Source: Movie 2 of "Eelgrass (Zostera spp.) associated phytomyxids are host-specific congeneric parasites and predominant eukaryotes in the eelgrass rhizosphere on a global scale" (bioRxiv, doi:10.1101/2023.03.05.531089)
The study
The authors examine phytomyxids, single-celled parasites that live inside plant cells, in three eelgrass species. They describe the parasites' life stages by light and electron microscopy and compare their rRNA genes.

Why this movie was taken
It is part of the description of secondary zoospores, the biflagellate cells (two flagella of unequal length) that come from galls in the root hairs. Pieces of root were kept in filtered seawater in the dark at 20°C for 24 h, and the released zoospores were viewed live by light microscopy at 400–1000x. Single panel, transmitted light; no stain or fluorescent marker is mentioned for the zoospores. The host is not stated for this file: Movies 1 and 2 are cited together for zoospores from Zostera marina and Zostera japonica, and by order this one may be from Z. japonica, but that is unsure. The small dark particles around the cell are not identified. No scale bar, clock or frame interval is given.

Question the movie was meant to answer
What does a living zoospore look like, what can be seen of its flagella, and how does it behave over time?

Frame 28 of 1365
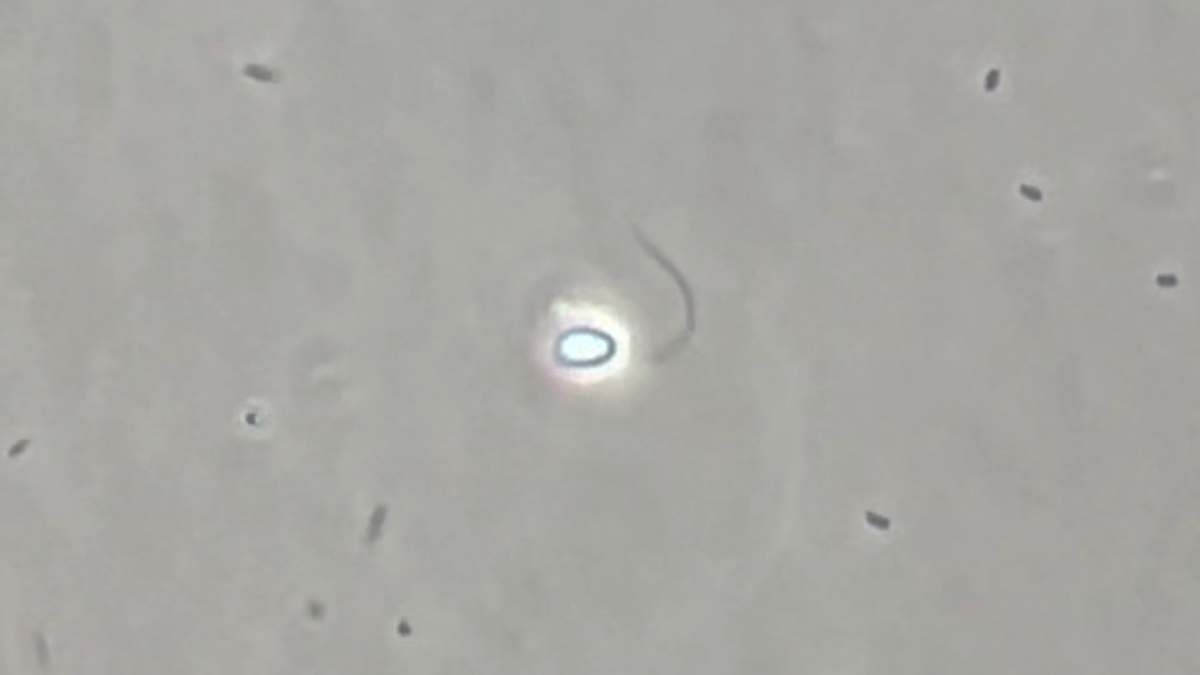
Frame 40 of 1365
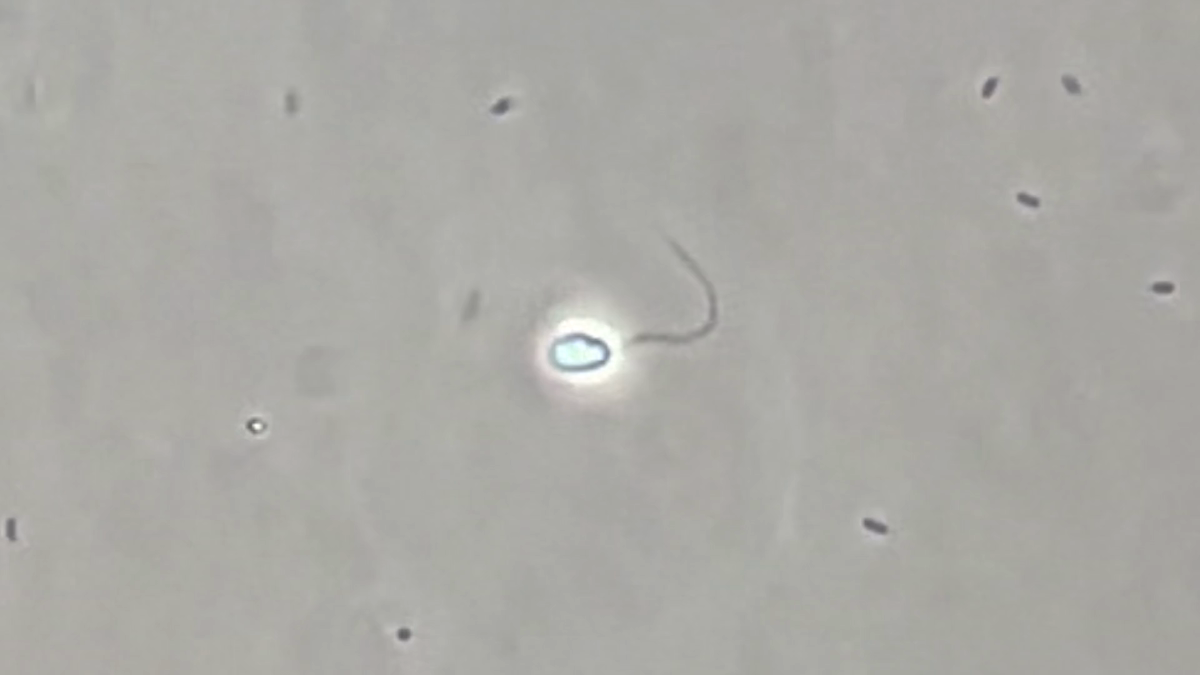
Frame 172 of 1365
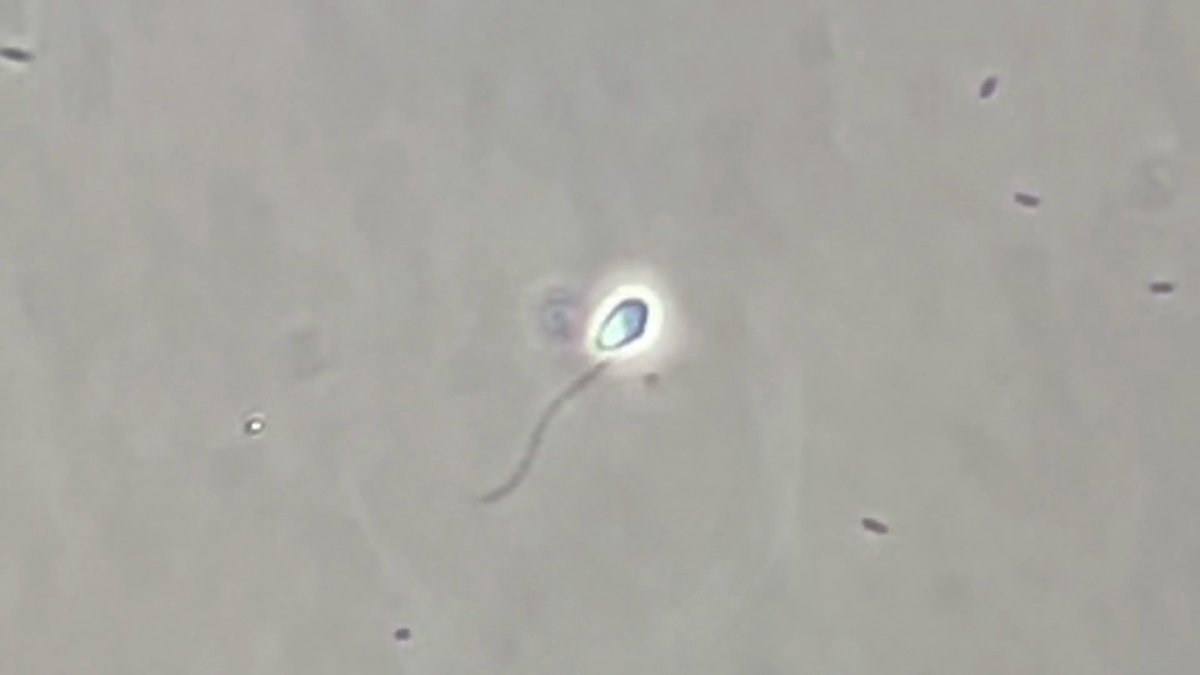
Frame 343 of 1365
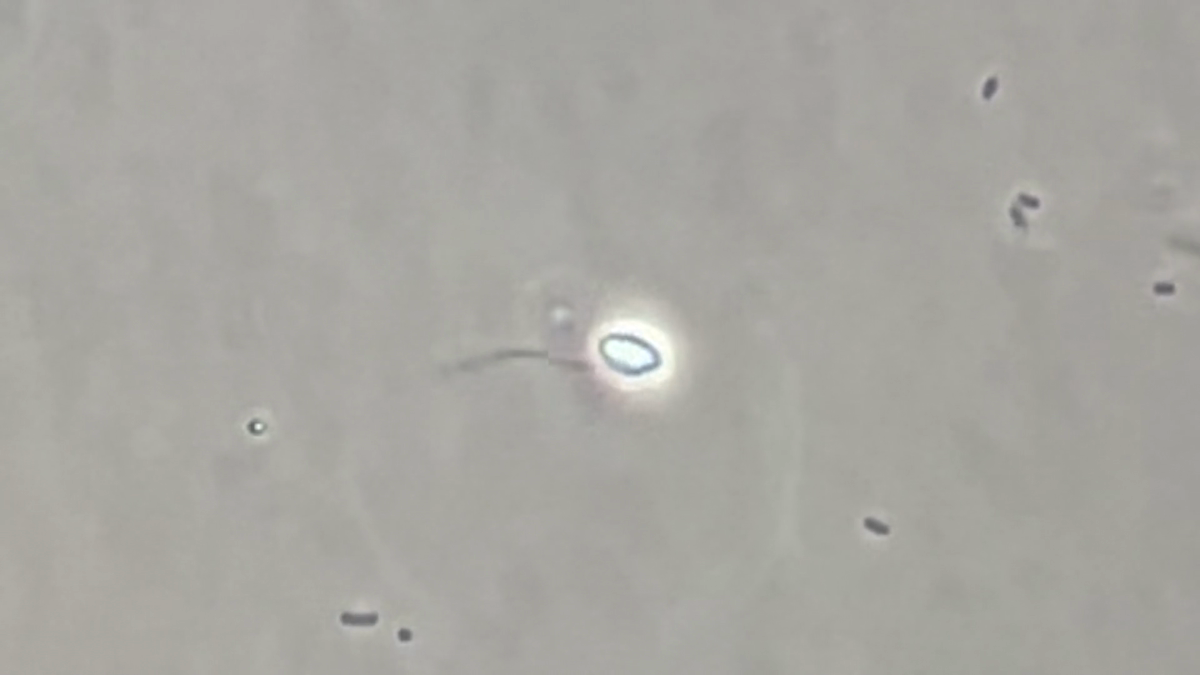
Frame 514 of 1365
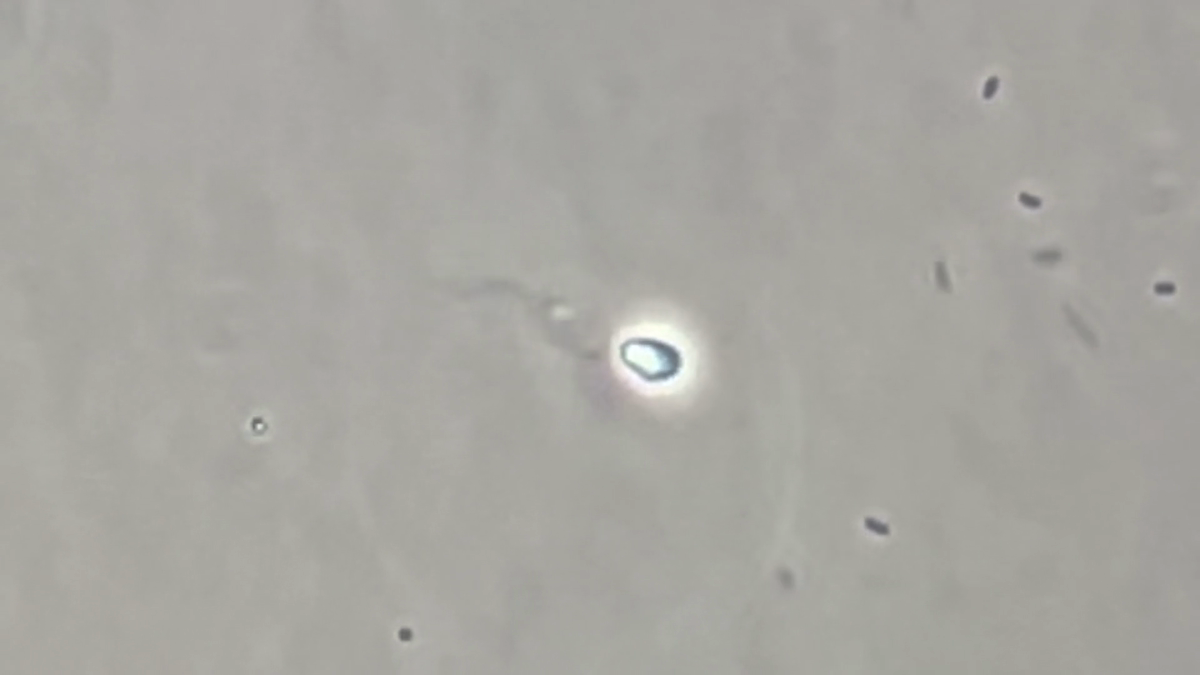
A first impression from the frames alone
Deep hooks curve to the same side throughout pivoting, but to either side once the cell swims. Seen: followed from base to tip, the deep bends at 28, 39, 78, 117, 234, 390, 623 and 856 all curve to the same side in the image. The hook at 1168 does too. Strong bends at 1036 and 1246, during the running phase, curve the opposite way. In sampled frames of the pivoting phase, the rapid swings of the flagellar pole also appear to go in one rotational sense, with slower return in the other. Inference: a fixed bending asymmetry of the axoneme viewed with the same cell face toward the glass would look one-handed. A free cell that rolls would show it from either face. This supports a surface-constrained pivoting phase and an intrinsic steering bias, which the notes described only as one-sided.

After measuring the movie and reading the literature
Pivoting zoospore hooks its flagellum mostly one way
In one seagrass-parasite zoospore pivoting on the spot, about eight of nine deep flagellar hooks curve the same way, each as the flagellar end of the body swings the other way; three clear opposite hooks show that the rule is not absolute, and the cause is untested.

A zoospore of an eelgrass phytomyxid spends about two thirds of this movie pivoting almost on the spot, then swims off. The first reader saw that the deep hooks of its long flagellum all curve one way while it pivots, and either way once it swims, and inferred that one face of the cell is held to the glass.

The strict form fails. Three clear opposite hooks occur while it pivots, at 208-214, 373-379 and 541; the still frames skipped them. A weaker form holds. I traced the flagellum in every available frame, with mirrored frames reversing the sign as they should. Of deep pivoting hooks (at least 90 degrees), 32 frames curve counter-clockwise and 2 clockwise, or about eight episodes to one; shallower bends show no such bias. Swimming offers four deep episodes, one to three, so the contrast between phases is slight (p about 0.05, one cell).

The hooks come with turning. With onsets chosen by rule, the flagellar base swung against the hook in eight of eight counter-clockwise pivoting hooks, by more than 30 degrees in seven, which random moments show 13% of the time; all five swimming hooks agree in direction. But clockwise hooks during pivoting brought no large swing (none of three), and frame by frame there is no correlation. Base angle and curvature come from the same trace, so this is association, not cause.

The mechanism is untested. A long flagellum bending near its base would turn the small body beneath it, as in squid sperm. The unseen short flagellum might instead turn the body, as in Phytophthora. The clockwise hooks may be the weaker reverse bends of an ordinary beat. Cell face sets turning sense in mouse sperm, so the reader's idea is not excluded, but the drifting body, contrary hooks and no view of rolling leave it unproven.

A second zoospore, in Movie 1, also bends only counter-clockwise, as one sustained bend. Two cells cannot establish a shared handedness.

The paper reports only that the long flagella are visible, with lengths. I found no live study of phytomyxid flagellar bending. This is a modest new instance of a known way of turning. High-speed recording of many zoospores, scoring rolling and both flagella, would decide whether the handedness belongs to the cell.

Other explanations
(a) First reader's: fixed axonemal asymmetry seen with one cell face to the glass, rolling once free. FOR: 32:2 frames >=90 while pivoting, both signs later, Movie 1 same sign. AGAINST: three CW hooks while pivoting; the body centre drifts tens of pixels. Rolling not scorable. The flagellum leaves focus between the CW hook at 541 and the CCW hook at 553, so a roll during pivoting is possible. 20%.
(b) The short anterior flagellum, unresolved, turns the body and the long one bends passively; in Phytophthora the posterior flagellum pauses during turns. Nothing here excludes it. 25%.
(c) Ordinary alternation of unequal principal and reverse bends: the CW hooks precede CCW hooks by a few kept frames and do not swing the body. 30%, compatible with the main reading.
(d) Chance: about nine deep episodes in one cell. 40% that the pivot-v-swim contrast is not real.
(e) Contact with bacteria or the bead beside the cell (556-565, 595-613). Does not explain 22-49, which is unobstructed. 5%.
Percentages are not exclusive.

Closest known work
Nearest: PMC5636881 (opened, passages). Squid sperm form a 'bent cane' at the neck; the head axis rotates while the flagellar axis is unchanged, explained by lower drag on the head. Same geometry; differs in cell, acid trigger and high-speed imaging. 
PMC9068220 (opened, passages): Phytophthora zoospores turn with the posterior flagellum paused and the anterior one rotating the body. Biflagellate plant parasite too; different motor and lineage.
PMC4354980 (opened, passages): in mouse sperm the face toward the glass sets circling or tethered-spinning sense (>50 cells for circling). It is the first reader's interpretation shown in another cell.
PMC8387022 (not opened, abstract): rolling lets sperm with asymmetric beats swim progressively.
Left as new: only the instance, one phytomyxid zoospore (second cell bent the same way). No live study of phytomyxid flagellar bending came up; the search covers open PMC titles and abstracts only.

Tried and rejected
First tracer included the halo; replaced by a minimal-path tracer, then capped in length. About 30 frames with halo, bead or bacterium captures rejected by eye, not blind to phase. Continuous whip-lag: no frame-wise correlation. Hand-picked onsets suggested that all hooks of either sign go with an opposite body swing; the automatic test did not support this for CW hooks in pivoting, so that claim is withdrawn. "Tip stays still while base moves" also withdrawn as evidence, since random pairs show it 70% of the time. Halo ellipse and Movie 1 body axis were not usable as independent body angles. Rolling could not be scored; no clock, so no rates. Frames about 1099-1150 lie at the image edge and were not used.

